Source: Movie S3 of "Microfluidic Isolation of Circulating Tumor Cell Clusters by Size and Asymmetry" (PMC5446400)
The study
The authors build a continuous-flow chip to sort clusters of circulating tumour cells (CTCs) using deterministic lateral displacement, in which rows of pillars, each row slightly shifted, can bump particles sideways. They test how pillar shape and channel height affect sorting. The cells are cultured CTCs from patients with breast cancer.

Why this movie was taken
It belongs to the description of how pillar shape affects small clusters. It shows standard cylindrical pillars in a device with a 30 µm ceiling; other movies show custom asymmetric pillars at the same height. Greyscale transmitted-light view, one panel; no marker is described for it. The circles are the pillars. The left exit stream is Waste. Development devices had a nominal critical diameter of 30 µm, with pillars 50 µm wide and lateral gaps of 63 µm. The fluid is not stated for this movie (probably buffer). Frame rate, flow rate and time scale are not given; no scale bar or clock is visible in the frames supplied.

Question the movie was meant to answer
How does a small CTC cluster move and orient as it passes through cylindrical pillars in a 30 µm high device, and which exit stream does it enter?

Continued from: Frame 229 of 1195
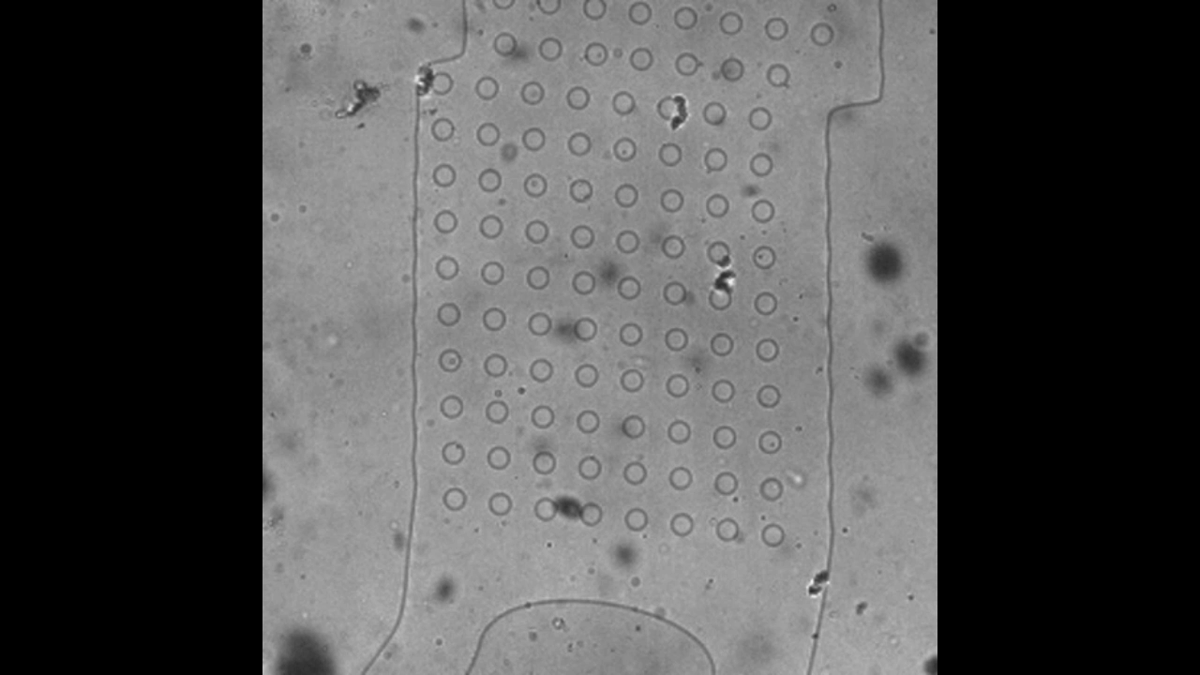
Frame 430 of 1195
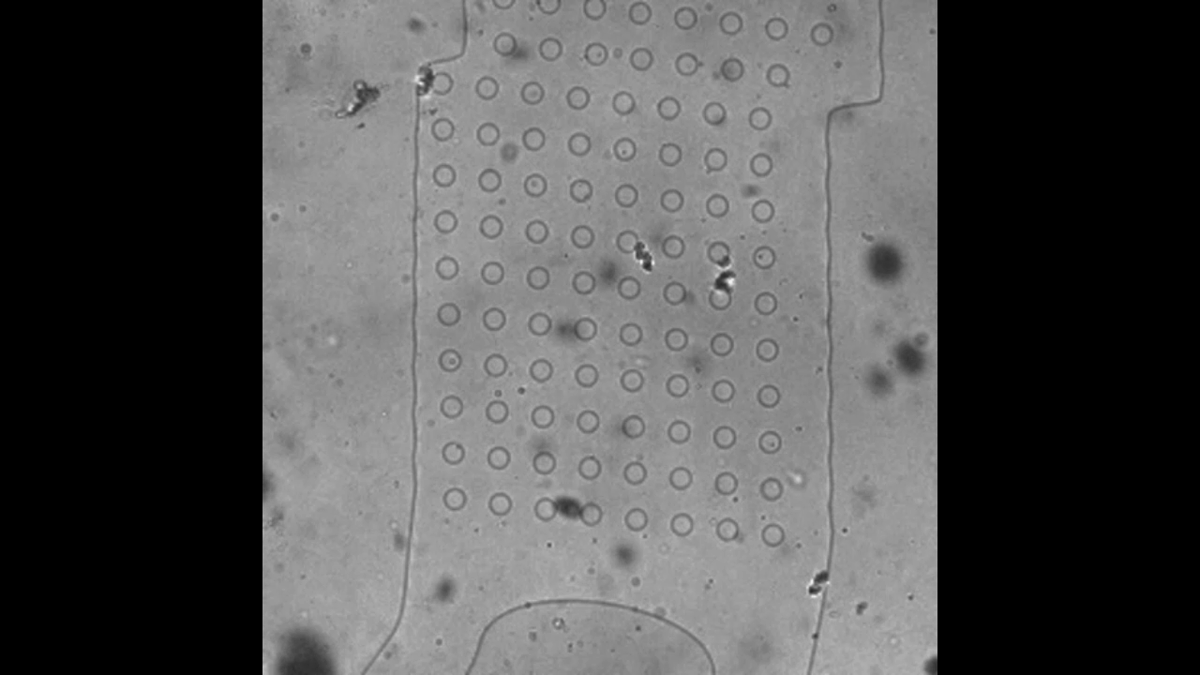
The tumour cell cluster loses its bump at once. At the very next pillar, directly below the one it had just ridden round, it swings across the wake and passes on the Waste side (about frames 285–325), lying obliquely with its leading end toward Waste: a second zigzag step. It then runs down the middle of the gaps for about two rows. By the end it has advanced about 350 µm, moved 80–90 µm toward Waste and reached a pillar one column over.

In the gap the chain draws together, shortening from about 90 to 65 µm as its lobes bunch, then lengthens again. Its tilt reverses too, leading end away from Waste. It comes over the upstream shoulder of the new pillar on the side away from Waste, lying steeply across the flow, then swings toward the flow direction along the flank. Diverging flow, perhaps with contact holding the trailing cells, probably drives this. The cells remain joined through bending and bunching, so the contacts are both flexible and strong enough for this flow. Alternating bumps and crossings resemble the mixed mode described for particles near the critical size in other arrays [PMC12113680]. The exit is still undecided.

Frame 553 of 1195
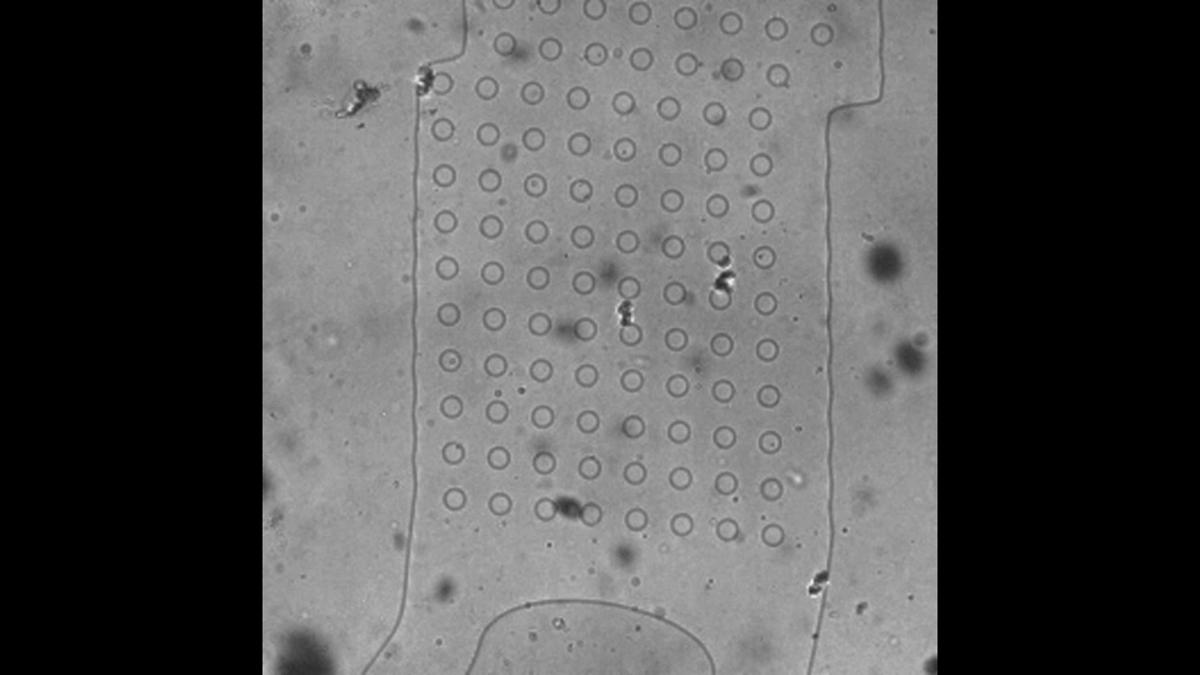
The tumour cell cluster is bumped once more, then stalls and probably begins another zigzag step. It first rides round the next pillar in this column on the side away from Waste (about frames 460–490), stretched to about 90 µm along its curve. Its leading cells then curl into the wake and it is drawn in behind the pillar. In all it advances about 140 µm, most of it early, and shifts some 45 µm toward Waste. Lately it has made little downstream progress and drifts about 10 µm toward the Waste side of the pillar ahead.

Flow is slow in the wake of one pillar and at the upstream face of the next. The cluster, now nearly parallel to the flow, almost fills the space between them and shortens to about 65 µm as its trailing lobes bunch up. Its leading cells lie against or very close to the downstream pillar, so contact may add to the delay. The trailing cells also swing toward Waste. Probably small differences in flow around the two sides are tipping the balance, and the aligned, narrow profile gives the round pillar little width to bump. The cells stay joined, but the cluster has not cleared this pillar.

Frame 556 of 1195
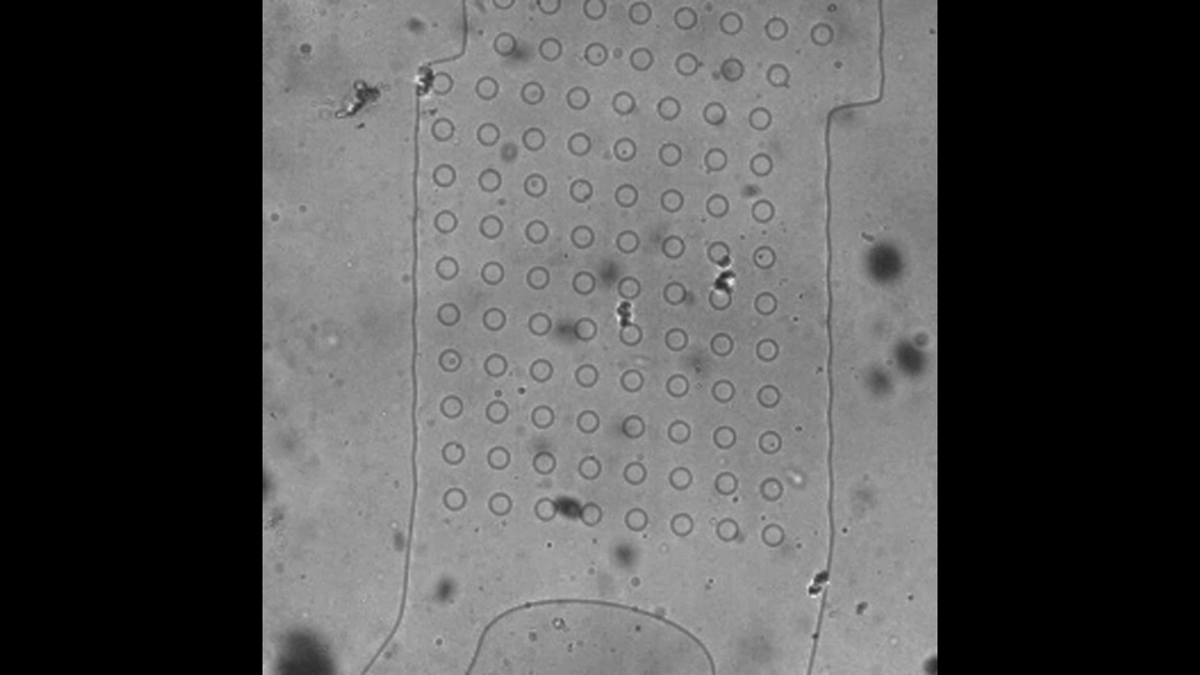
The tumour cell cluster is still caught between two pillars of the same column, creeping toward the Waste side. Over these three frames it shifts only about 2–4 µm that way, with no clear downstream progress, and its leading cells remain at the upstream shoulder of the pillar ahead. The shift is small, but it continues the earlier sideways drift, while the lodged clumps stay fixed.

This is what slow flow near the pillar's upstream face would produce: there the fluid has little forward speed and begins to turn aside, so the cluster is probably sliding off the dividing streamline into the Waste-side gap. Light contact with the pillar could slow it in the same way. The chain stays nearly parallel to the flow and its cells remain joined, so it still offers a narrow profile. A zigzag step looks slightly more likely, but the cluster has not passed this pillar.

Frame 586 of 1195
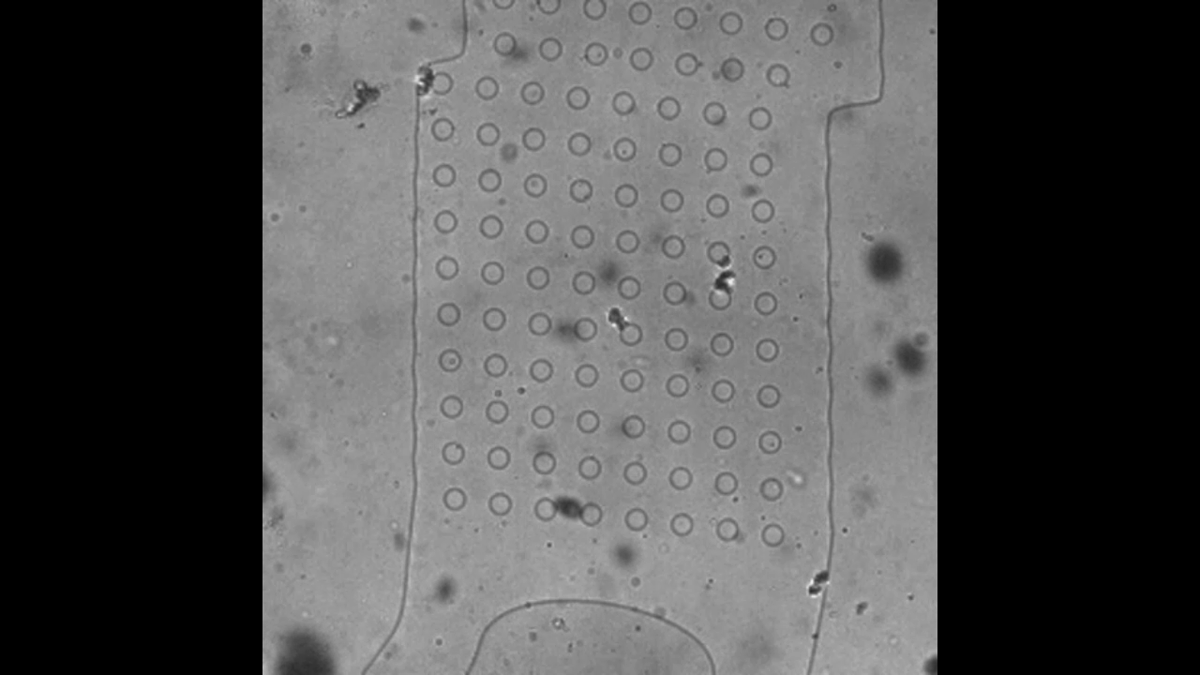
The tumour cell cluster is now pivoting around its leading cells, which makes a zigzag step on the Waste side of this pillar considerably more likely. Its leading cells stay at or very near the upstream shoulder, shifting only about 10 µm, while the trailing cells swing 20 µm or more toward Waste and somewhat less downstream. The turn starts slowly and gathers pace.

The chain also folds as it turns: its trailing cells gather into a rounded knot, joined to the pillar end by a thinner neck, and the cluster is down to about 60 µm long. Probably the leading cells are held by light contact or by the nearly still fluid at the pillar face, while the bunched trailing cells reach faster fluid entering the Waste-side gap. That speed difference would turn the cluster like a lever, with drag rising as more of it enters the gap. If this continues, the trailing end could pass first.

The cluster now lies obliquely across the flow, so the narrow, aligned profile I stressed earlier does not describe the step as it unfolds. Its cells remain joined, so the contacts withstand this uneven pull. The pillar has not yet been passed.

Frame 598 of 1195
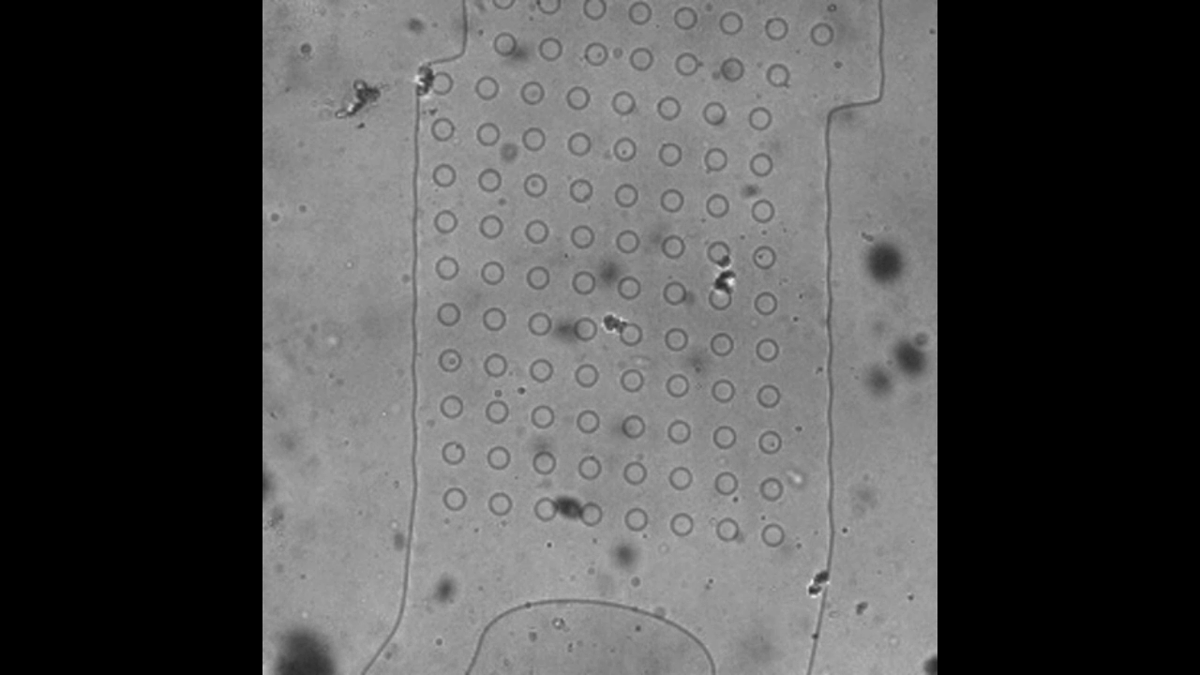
The tumour cell cluster is levering into the Waste-side gap, so the zigzag step at this pillar is now close to committed. Its original leading cells remain at the pillar's upstream shoulder, probably in contact, while the trailing cells swing a further 10 µm or so toward Waste and 15–20 µm downstream. The chain now lies almost crosswise to the flow, with its former trailing end out in the gap, nearly level with the held end.

Faster fluid in the gap probably pulls the free cells while contact or near-still fluid holds the others. Most of the cluster now lies beyond the pillar's Waste-side edge, so further turning should carry the former trailing end through first.

Lying crosswise, the cluster spans much of the gap, yet it is not bumped back. This suggests that where its centre sits and how it pivots matter as well as its profile. The cells stay joined, but the cluster has not yet passed the pillar.

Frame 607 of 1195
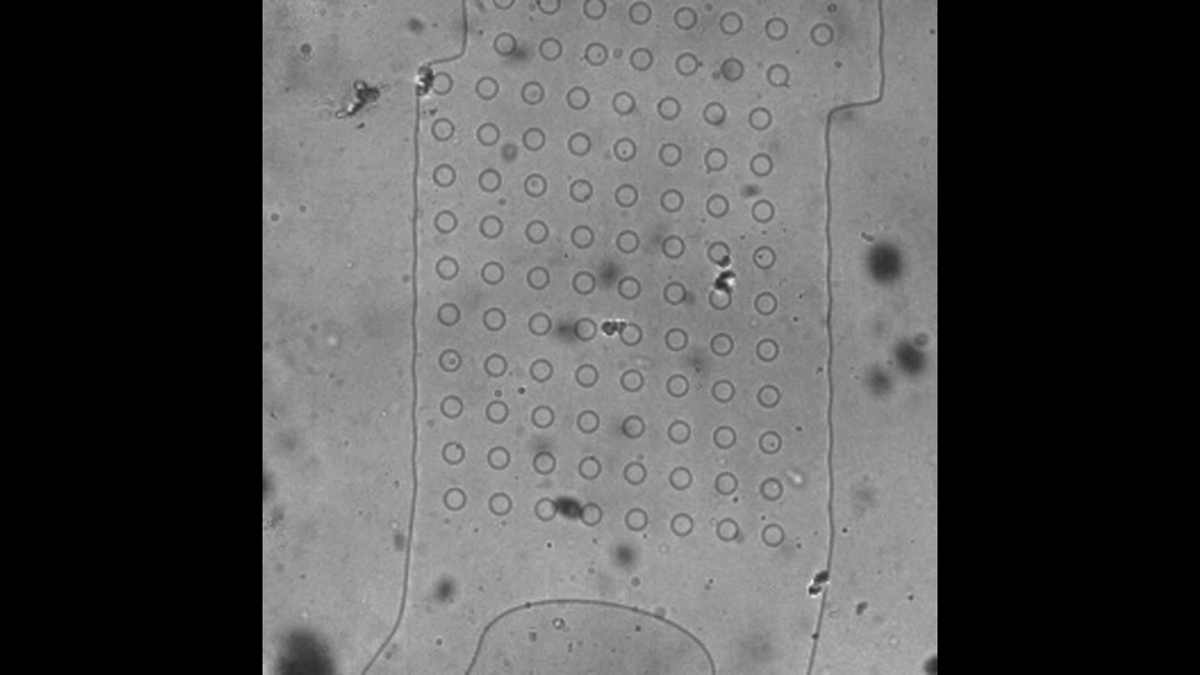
The tumour cell cluster has swung fully crosswise to the flow, and its former trailing end is now becoming its leading end. Those cells advance about 10–15 µm downstream with little further shift toward Waste, reaching or just passing the level of the held cells, which stay at the pillar's upstream, Waste-side shoulder. The free cells are thus moving along an arc around a nearly fixed pivot.

The gap is narrowest here, so faster fluid probably drags the free cells forward while contact, or near-still fluid at the pillar face, holds the rest. The cluster spans most of the gap but stops short of the neighbouring pillar, so it is not visibly wedged between the two. Its bulk lies well outside the pillar's Waste-side edge, strengthening the case for a zigzag step.

The lobes stay joined, so the cell-cell contacts are holding as the chain turns. The held cells must still let go and follow before this step is complete.

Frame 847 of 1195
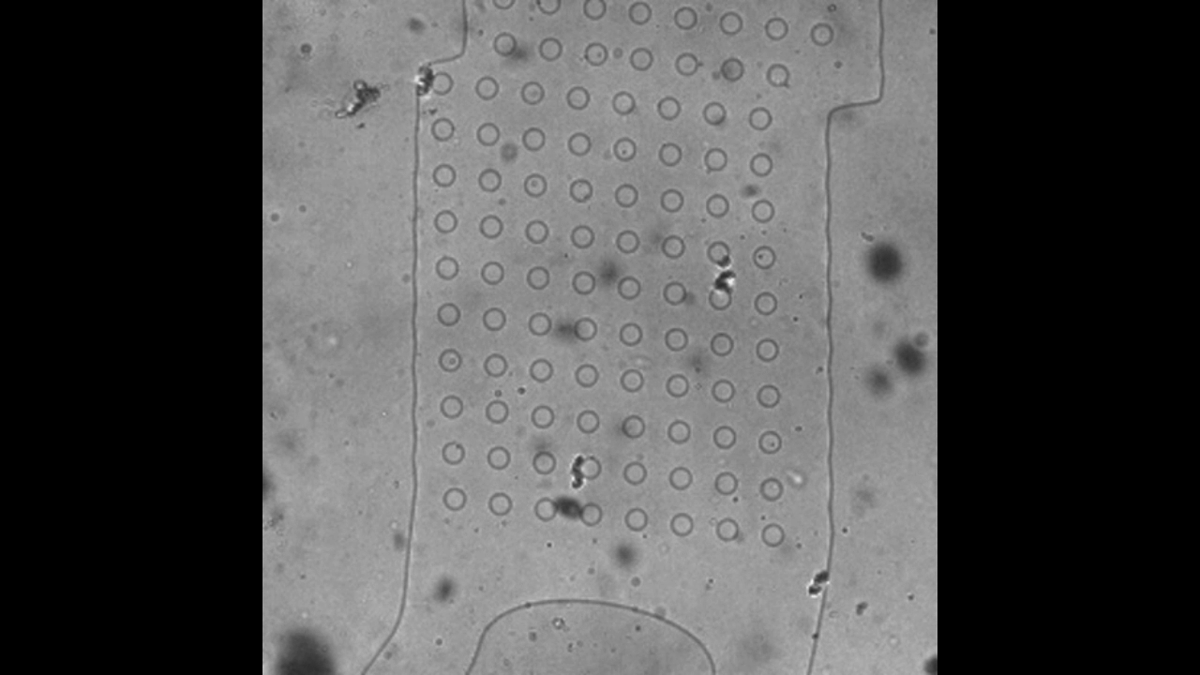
The tumour cell cluster completes the zigzag step it was levering through, and is now most of the way through another. The held cells slide round the pillar's Waste-side flank and let go (about frames 611–650), and the folded chain opens out from about 60 to 90 µm with its former trailing end leading. It then rides down the middle of the gaps for two rows, keeping much the same oblique tilt toward Waste, as near-symmetrical flow between two pillars would allow. In all it travels about 350 µm downstream and 80–90 µm toward Waste.

Behind the second of these rows the cluster turns crosswise (about 735–751) and is carried onto the upstream face of a pillar one column over. It drapes there as an arch, one end on each side (767–785), and then the Waste-side end wins: it advances into the gap while the other cells slide off the face, unwrapping the chain until it lies nearly parallel to the flow. Faster gap fluid probably tows the leading cells, and the joined cells pull the rest along. Bending without separation supports flexible, intact contacts.

Repeated crossings show that round pillars do not keep this cluster bumped, despite its length. One row of pillars remains. It lies nearly in line with the divider's crest, so its exit is undecided.

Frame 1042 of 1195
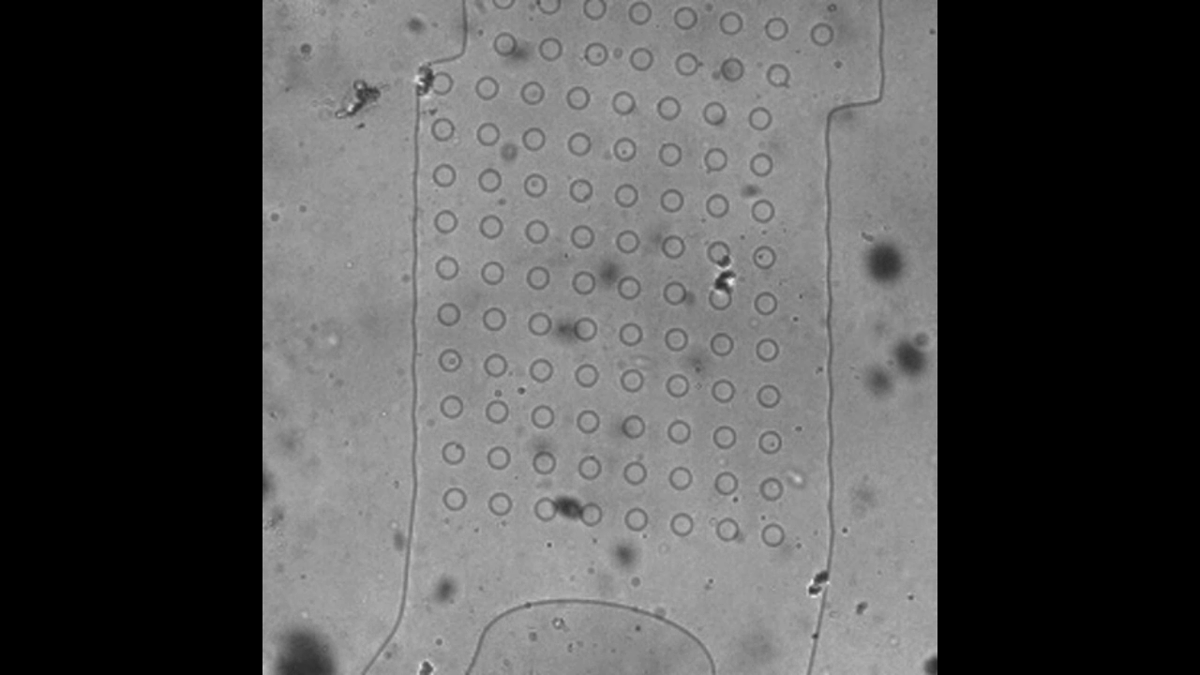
The tumour cell cluster has entered the Waste exit, so the round pillars at this ceiling height did not keep this small cluster displaced. It first passes the last row in a gap between two pillars, lengthwise and without another column change (about frames 889–921), staying on the Waste side of its column. It crosses a blurred dark spot there without being deflected, so that spot lies outside its path. Once clear, it turns toward Waste and reaches the outlet, having travelled about 480 µm downstream and 370 µm toward Waste since the last pillar it rounded. Most of that sideways travel comes in the open chamber, where flow splits around the divider.

There the cluster straightens into a rod about 85–90 µm long and tilts along its path. It speeds up as the outlet narrows, from about 3 to more than 5 µm per frame, against about 1.4 through the array. Without pillars to delay or bend it, it probably just follows the streamlines. Its joined lobes show that its contacts survived the bending. Its width, nearer 20–25 µm, lies below the nominal 30 µm critical diameter and probably set its effective size more than its length did. This is one cluster, not a sorting rate.

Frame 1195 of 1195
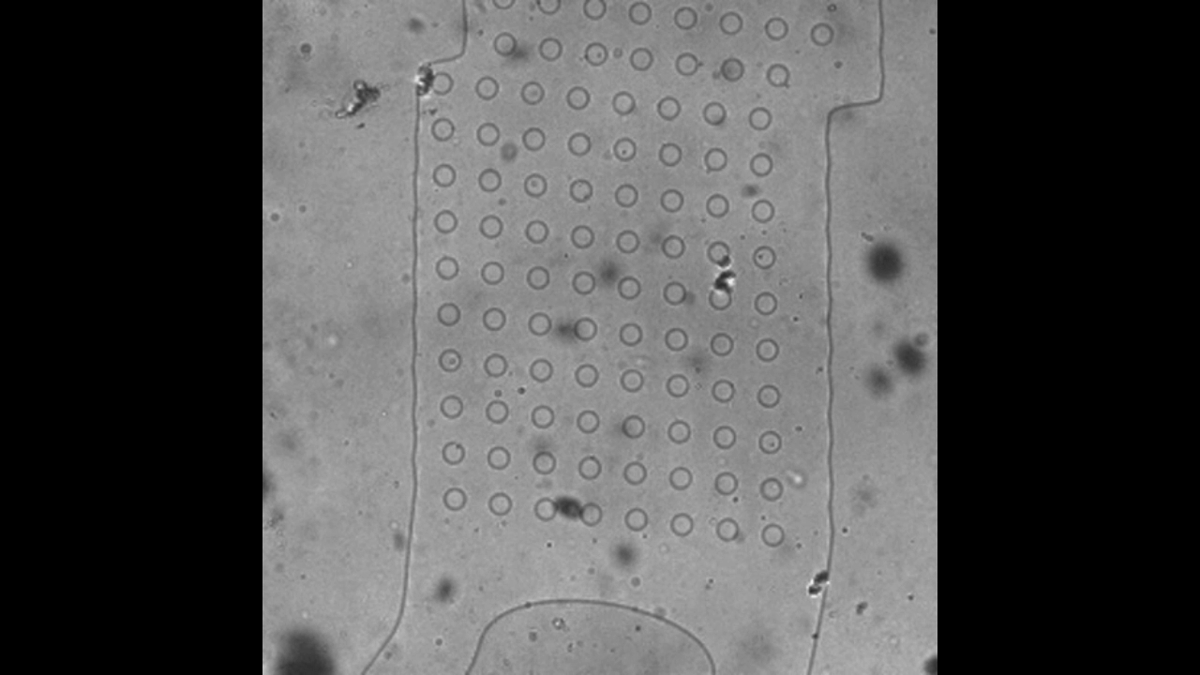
The tumour cell cluster has now left through the Waste outlet. The trailing cells that were still at the edge of view are gone within a few frames, and no other cluster follows. This completes its passage: the round pillars did not keep this chain of cells displaced, and no cells recognisably shed from it remain on the pillars. Its cell-cell contacts therefore probably survived the whole visible route, though what happens further down the outlet is unknown.

Fluid is still flowing. A few faint bodies, far smaller than the cluster, travel down the gaps, and most drift toward Waste as they go, so flow through the array itself probably leans that way. One of them reaches the upstream face of a pillar and all but stops, as fluid there should be nearly still; the cluster was probably delayed at pillar faces for the same reason. The lodged clumps and the two small round bodies do not move in this flow, so they are probably attached, or debris outside the channel.

These frames cannot separate the effects of pillar shape and the 30 µm ceiling, which needs the asymmetric-pillar movies and more clusters.

